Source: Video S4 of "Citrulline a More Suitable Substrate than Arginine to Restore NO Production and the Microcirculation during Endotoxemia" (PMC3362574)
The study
The authors infuse male C57/Bl6 mice intravenously with endotoxin (LPS) or saline for 18 hours, add L-citrulline, L-arginine or the control amino acid L-alanine during the last 6 hours, and examine jejunal microcirculation, amino-acid levels and nitric oxide production.

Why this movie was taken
It is the representative recording for the LPS plus L-citrulline group; companion videos show the other groups. After the infusion the mouse was anaesthetised, a segment of jejunum was exteriorised and cut open lengthwise, and the mucosa with its villi was viewed live with a sidestream dark-field (SDF) imager held on a stand. No dye or fluorescent marker is described; in SDF imaging, contrast comes from light absorbed by haemoglobin, so vessels containing red blood cells look dark on a lighter grey background. Single greyscale panel, 90 frames; no clock or scale bar is visible in the frames supplied, and the frame interval is not given.

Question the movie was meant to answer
Which vessels of the villi, small and large, carry blood flow in this treatment group, and how is that flow distributed in space and time?

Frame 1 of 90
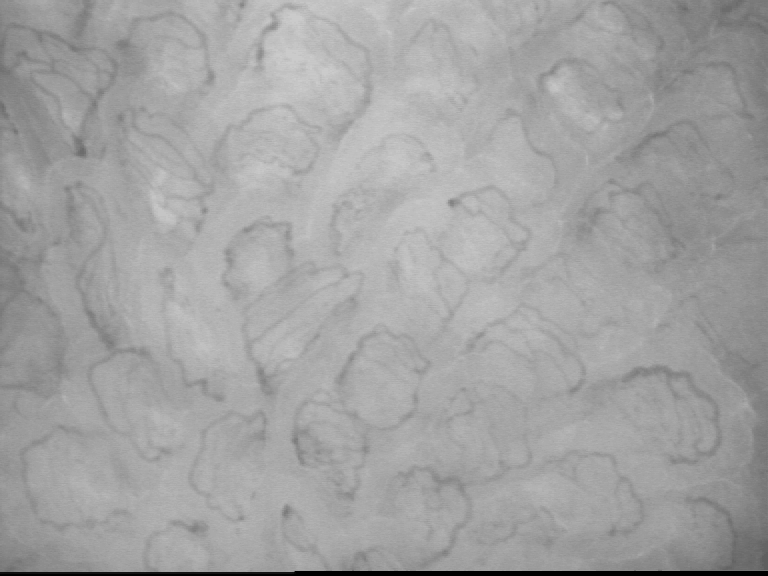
Jejunal villi, seen from the gut lumen, each carry a small vascular bed just beneath the epithelium. In mouse villi generally, an arteriole climbs toward the tip and feeds a subepithelial capillary mesh that drains into a venule, supplying the epithelium and carrying off absorbed nutrients. Endotoxin can disturb this supply: inflammation injures endothelium, and arginine, the substrate for nitric oxide synthases, becomes scarce. Citrulline can be converted to arginine inside cells, so it may sustain endothelial nitric oxide and arteriolar relaxation. The movie tests which vessels are actually perfused under that treatment.

At this moment, red cells fill vessels in most villi, since haemoglobin absorption outlines looping marginal vessels at many villus edges. Finer capillaries cross several villi, and in the upper-left villus thin branches join a thicker, darker trunk, probably a collecting venule, though flow direction is needed to tell. The pale bands around the loops are probably epithelium and intervillous space, which hold no red cells. Filling looks uneven: some villi show a dense mesh, others little more than a faint rim, which could mean fewer red cells or simply vessels lying out of focus. A still frame shows red-cell content; only movement of cells or plasma gaps will separate flow from stasis.

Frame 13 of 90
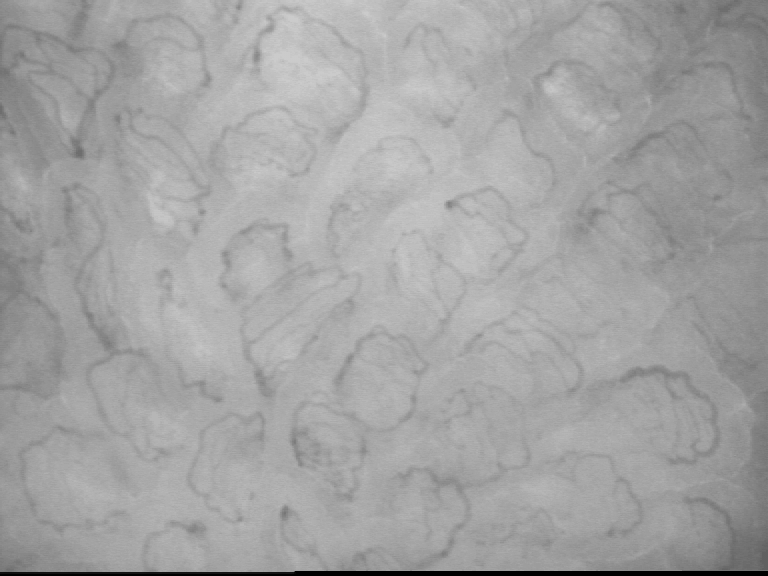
Blood is moving through these villi, in small vessels as well as large ones. In the mesh-bearing villus left of the top centre, alternating darker and paler stretches, groups of red cells and the plasma between them, run steadily along an inner capillary at about 6 pixels per frame. At the right edge, red-cell groups pass along a slender capillary more slowly, at about 3.5 pixels per frame. Vessels that look unchanged are therefore being refilled as fast as they drain, at least here.

The narrow villus left of the fan-shaped one shows the same thing in a marginal vessel: from about frame 9 a short, faint gap in the red cells enters its upper end and has gone about half the length by frame 13. In the small villus near the top, a descending capillary that was barely visible fills into a continuous line by about frame 9, probably as red cells re-enter it.

The mucosa also slides slowly in one direction. I see no back-and-forth rhythm, so breathing or contraction need not be invoked.

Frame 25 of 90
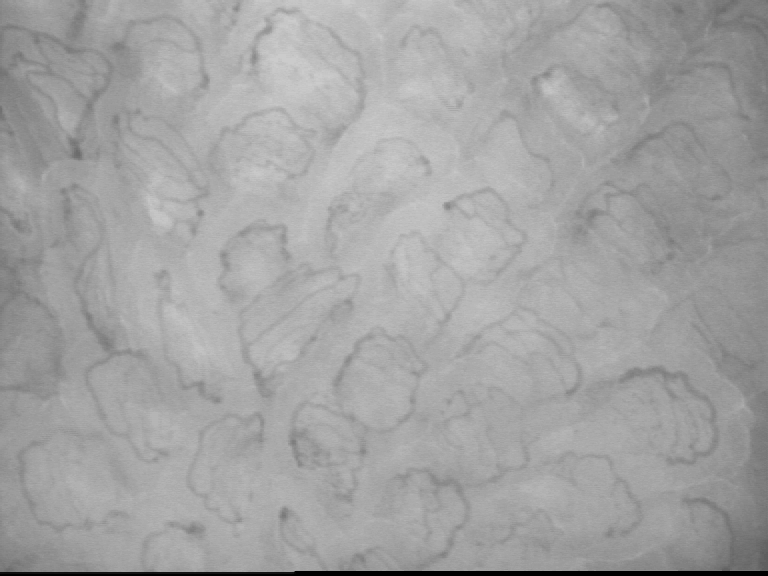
Plasma gaps now travel along whole marginal vessels, which proves flow and gives its direction. In the rounded lower-left villus, a pale break in the red-cell column enters the lower margin at about frame 15, climbs the side and reaches the upper end by about 24, with red cells closing in behind it; that is roughly 20 pixels per frame. In the bright-cored upper-right villus, another gap starts at the far end of the arching margin at about frame 17 and is still moving toward the thicker, darker end at 25, at about 11 pixels per frame. The vessel does not close: a red-cell-poor stretch passes through it.

The dark knot at the right end of the arching vessel just above the centre behaves similarly. It pales around frames 13–16 and then darkens past its starting level by 25, most simply because a red-cell-poor stretch reached it and a denser column followed. A tilt of the villus could add to the contrast. In the small villus near the top, the descending capillary briefly loses its red cells around frames 16–22.

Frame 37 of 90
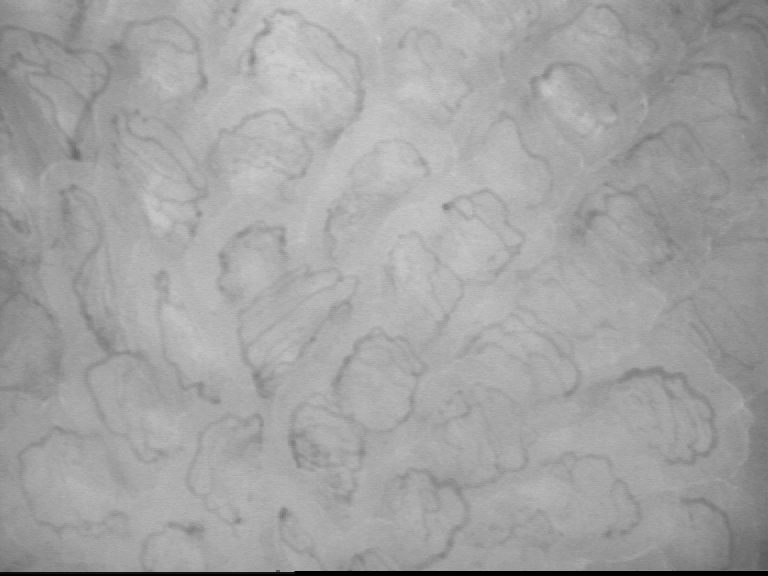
Red cells keep streaming and the gaps remain local to single vessels. The gap in the bright-cored upper-right villus clears its dark end by about frame 29, leaving the whole margin filled. A new one runs round the margin of the round villus just above the fan-shaped one from about frame 28 to 35, at 17–19 pixels per frame, and a smaller one enters the lower-left villus at about 32 along the same route as its predecessor. Neighbouring villi do not empty together, so these look like uneven sharing of red cells and plasma at individual branch points rather than a fall in supply to the mucosa.

The dark knot on the arching vessel weakens moderately, as a denser red-cell group would when it disperses, though tilt is also possible. The neighbouring corner knot stays equally dark. Faint streaks in the branch beside it move toward the knot at roughly 12 pixels per frame, so this vessel receives blood from the margin and probably drains it down into the villus core.

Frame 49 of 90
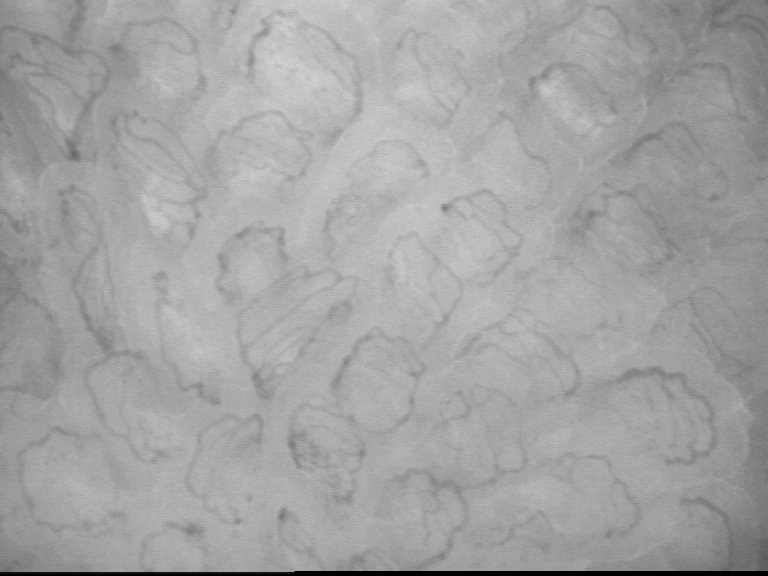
The small villus near the top shows intermittent filling most clearly. A gap passes down its descending capillary at about frames 39–45, and then the front of a new red-cell column advances from the upper end to the lower corner between about 44 and 49. The sharpening is a vessel refilling, and nearby vessel ends in the same villus stay visible, so focus does not explain it.

In the pale villus right of centre, one inner capillary loses its red cells from about frame 41 and is still pale at 49, while a neighbouring capillary becomes easier to trace. Red cells may have been diverted from one path to another, although the second change is small. Gaps also enter the margin of the large villus near the top and the villus with a dense mesh below the fan-shaped one.

The lower-right villus differs. Its thick marginal vessel and slender inner branches are full of red cells, yet I can follow no gap or fast cluster through them. Its flow may be very slow, or the column too uniform to reveal movement.

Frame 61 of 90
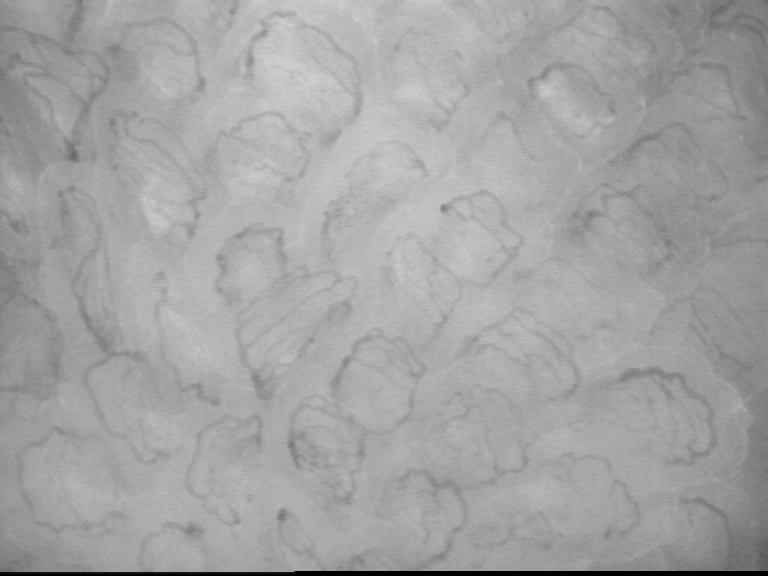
Long gaps move along marginal vessels in several villi, each on its own schedule. One crosses the right margin of the large villus near the top from about frame 46 to 58 at 14 pixels per frame, and another travels along the margin of the dense-mesh villus from about 47 to 57 toward the darkest part of its mesh. The red-cell column is restored behind each.

The fading of the pointed villus's descending vessel at the end is another such gap. Its leading edge leaves the tip at about frame 58, moves down at about 25 pixels per frame, and by 61 the upper vessel is dark again while the lower stretch is pale. The comb-like lines sit at the moving edges, because the two interlaced video fields catch the front in different places; they mark red-cell motion rather than tissue motion.

The small villus near the top begins another pale phase at about 59. In the pale villus right of centre, the emptied inner capillary has not refilled, so this interruption outlasts the passing gaps. Supply continues everywhere else I can follow it.

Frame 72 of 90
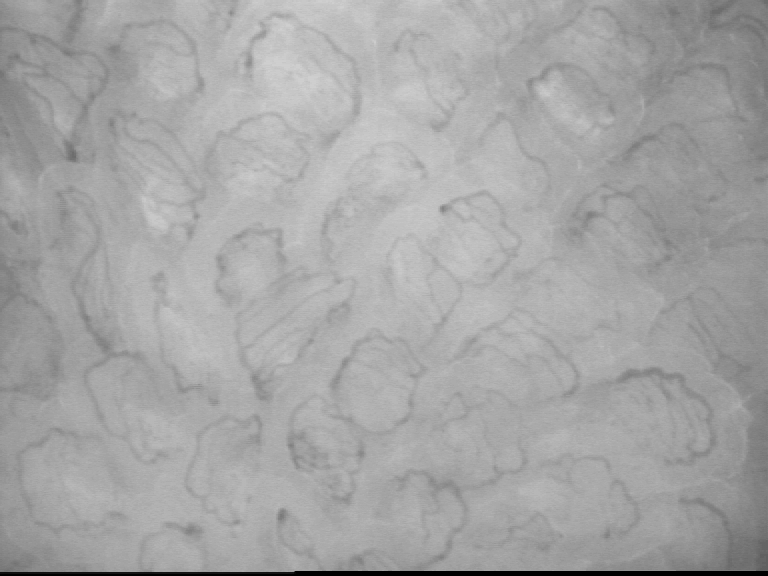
The pointed villus refills from the tip downward by about frame 65, as its gap leaves the lower end. A longer gap crosses the narrow villus left of the fan-shaped one: red cells drain out of the upper vessel from about 61, the pale stretch moves down the margin, and by 72 it is leaving the dark lower end with a fresh column behind it. Another follows the earlier route through the dense-mesh villus, and the small villus near the top regains its descending capillary by about 71. Flow through these vessels is continuous, but the red cells arrive in trains.

One vessel changes speed. In the upper-right villus with a thick margin, the finer distal part of the marginal vessel showed only fast, faint streaks before. From about frame 59 individual light and dark groups become distinct and creep at 1–2 pixels per frame, more than ten times slower than the gap that crossed this vessel earlier. That is a local near-stall, perhaps from a branch competing for flow or a cell lodged briefly downstream; the movie does not show which.

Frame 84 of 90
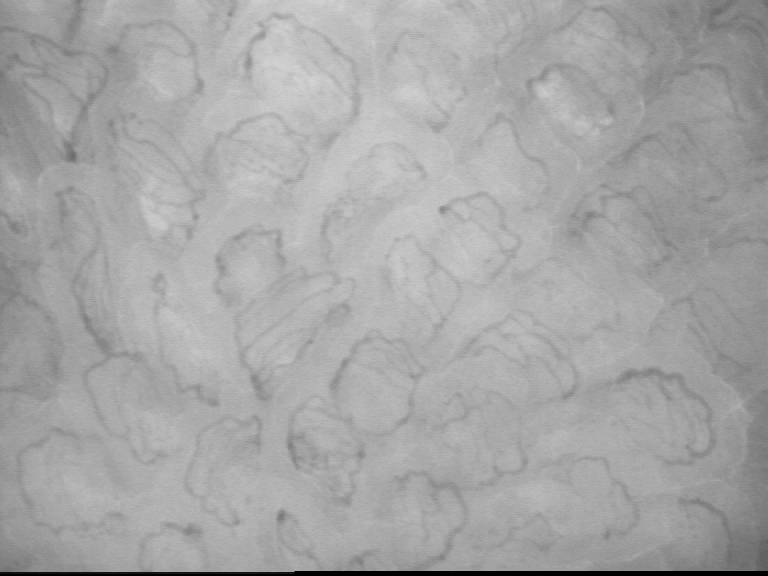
The near-stalled vessel in the upper-right villus recovers: its slow groups stop being visible at about frame 74, and from 77 a gap sweeps along it toward the thick trunk at about 17 pixels per frame. The slowing was therefore temporary, and the vessel had not been blocked for good.

In the tall villus at the left edge, a gap runs down the margin from about frame 74 to 82 at about 20 pixels per frame, toward the dark lower end. A third gap enters the dense-mesh villus at about 81, some 17 frames after the one before, and the small villus near the top starts another pale phase at about 82. Such recurrence suggests an unstable division of red cells at an upstream branch, though this is a guess.

The fan-shaped villus stays stable. Its parallel capillaries and beaded right margin keep their contrast, and faint streaks along the left margin move toward the dark trunk, which supports that trunk as a collecting vessel. The lower-right villus still shows no cluster passing through.

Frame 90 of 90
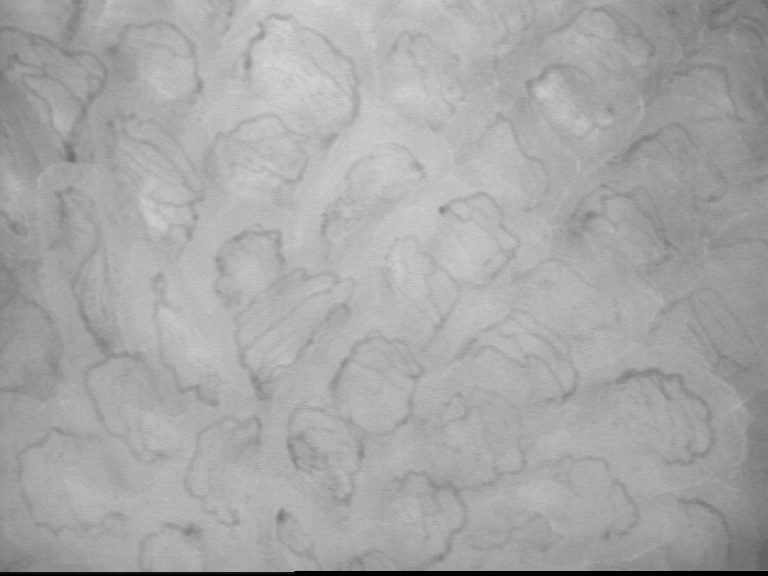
The villi end the recording with blood still moving through marginal vessels and inner capillaries. In the small villus near the top, a gap empties the descending capillary around frame 87 and red cells are coming back down it by 90. The third gap leaves the dense-mesh villus, and a fresh one enters the arching margin of the bright-cored upper-right villus. The upper-right vessel that had nearly stalled passes its gap out into the trunk by about 86. The fan-shaped villus keeps its right margin unchanged.

Two places remain different. The inner capillary of the pale villus right of centre has not regained its red cells, so it has carried few or none since it emptied. In the lower-right villus, the thick margin shows no travelling gap, and the beaded contents of its inner capillaries have crept at most a few tenths of a pixel per frame, so slowly that tissue deformation could account for some of it.

Overall, flow reaches small and large vessels in most villi, but not evenly: some capillaries fill intermittently, one has emptied and one villus may be nearly stagnant. Without the companion groups, this recording cannot show that citrulline caused the pattern.

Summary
Each jejunal villus carries a vascular bed under its epithelium. In adult rat villi, the arteriole climbs to the tip and splits into vessels along the villus crests, which feed a capillary network draining to venules (PMC11476829). Endotoxin can reduce the number of perfused villus vessels, and in mice citrulline improves it only when endothelial nitric oxide synthase is present (PMC8584871).

Blood moves through most villi from the first frames. Plasma gaps and red-cell groups travel along marginal vessels at about 10–25 pixels per frame, crossing a whole margin in roughly 5–12 frames, and along several inner capillaries at about 2–10. Gaps cross single vessels at different times: the lower-left villus (frames 15–24), the bright-cored upper-right villus (17–29), the large upper villus (46–58), the pointed villus (58–65), the narrow villus (61–73) and the left-edge villus (74–82). The small villus near the top empties and refills repeatedly. One upper-right vessel slows to 1–2 pixels per frame at about 59–73, then recovers. The mucosa drifts slowly one way, without a visible breathing rhythm. Frame numbers are the only times available.

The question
Both large and small vessels carry flow. Movement is traceable along most marginal loops and in inner capillaries of many villi, including the mesh-bearing villus left of the top centre, the right-edge villus and the villi in the lower middle. Where streaks can be followed to a dark knot or trunk, as in the corner-knot, dense-mesh and fan-shaped villi, they run toward it, so these are probably collecting vessels.

In space, flow is widespread but uneven. The lower-right villus is full of red cells, yet shows no travelling gap or fast cluster; it may be nearly stagnant, or its column may be too uniform to reveal flow. In time, most vessels flow throughout, with brief gaps, one temporary near-stall, and one inner capillary of the pale villus right of centre that empties at about frame 41 and stays pale to 90. In the companion LPS-plus-arginine recording, moving contrast is mostly confined to marginal loops, whereas here and in the saline-plus-citrulline recording it also fills many inner capillaries. That fits better capillary perfusion with citrulline, but single recordings that differ in focus and contrast cannot establish the effect. Without a scale or frame interval, speeds cannot be given in physical units.

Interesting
1. Plasma gaps recur in the same vessels, for example three times in the dense-mesh villus, about 17 frames apart (frames 52, 70 and 86 at mid-passage). Unstable division of red cells at an upstream branch could do this, as could rhythmic arteriolar tone; confidence in either is low. Imaging the feeding arteriole's diameter alongside red-cell flux would separate them.

2. The pale villus's inner capillary empties at about frame 41 while a neighbouring capillary becomes slightly easier to see. Red cells may have switched paths, or a cell may have plugged the first vessel; I am confident of the emptying, less so of the switch. Labelled leukocytes and a fluorescent plasma tracer would show whether the pale capillary is plugged or carries plasma alone.

3. The lower-right villus looks well filled but nearly motionless, so red-cell content alone would overstate its perfusion. Confidence that flow is very slow is moderate, because a dense column can hide movement. A few labelled red cells would settle it, and counting such villi across the groups would show whether citrulline makes them rarer.

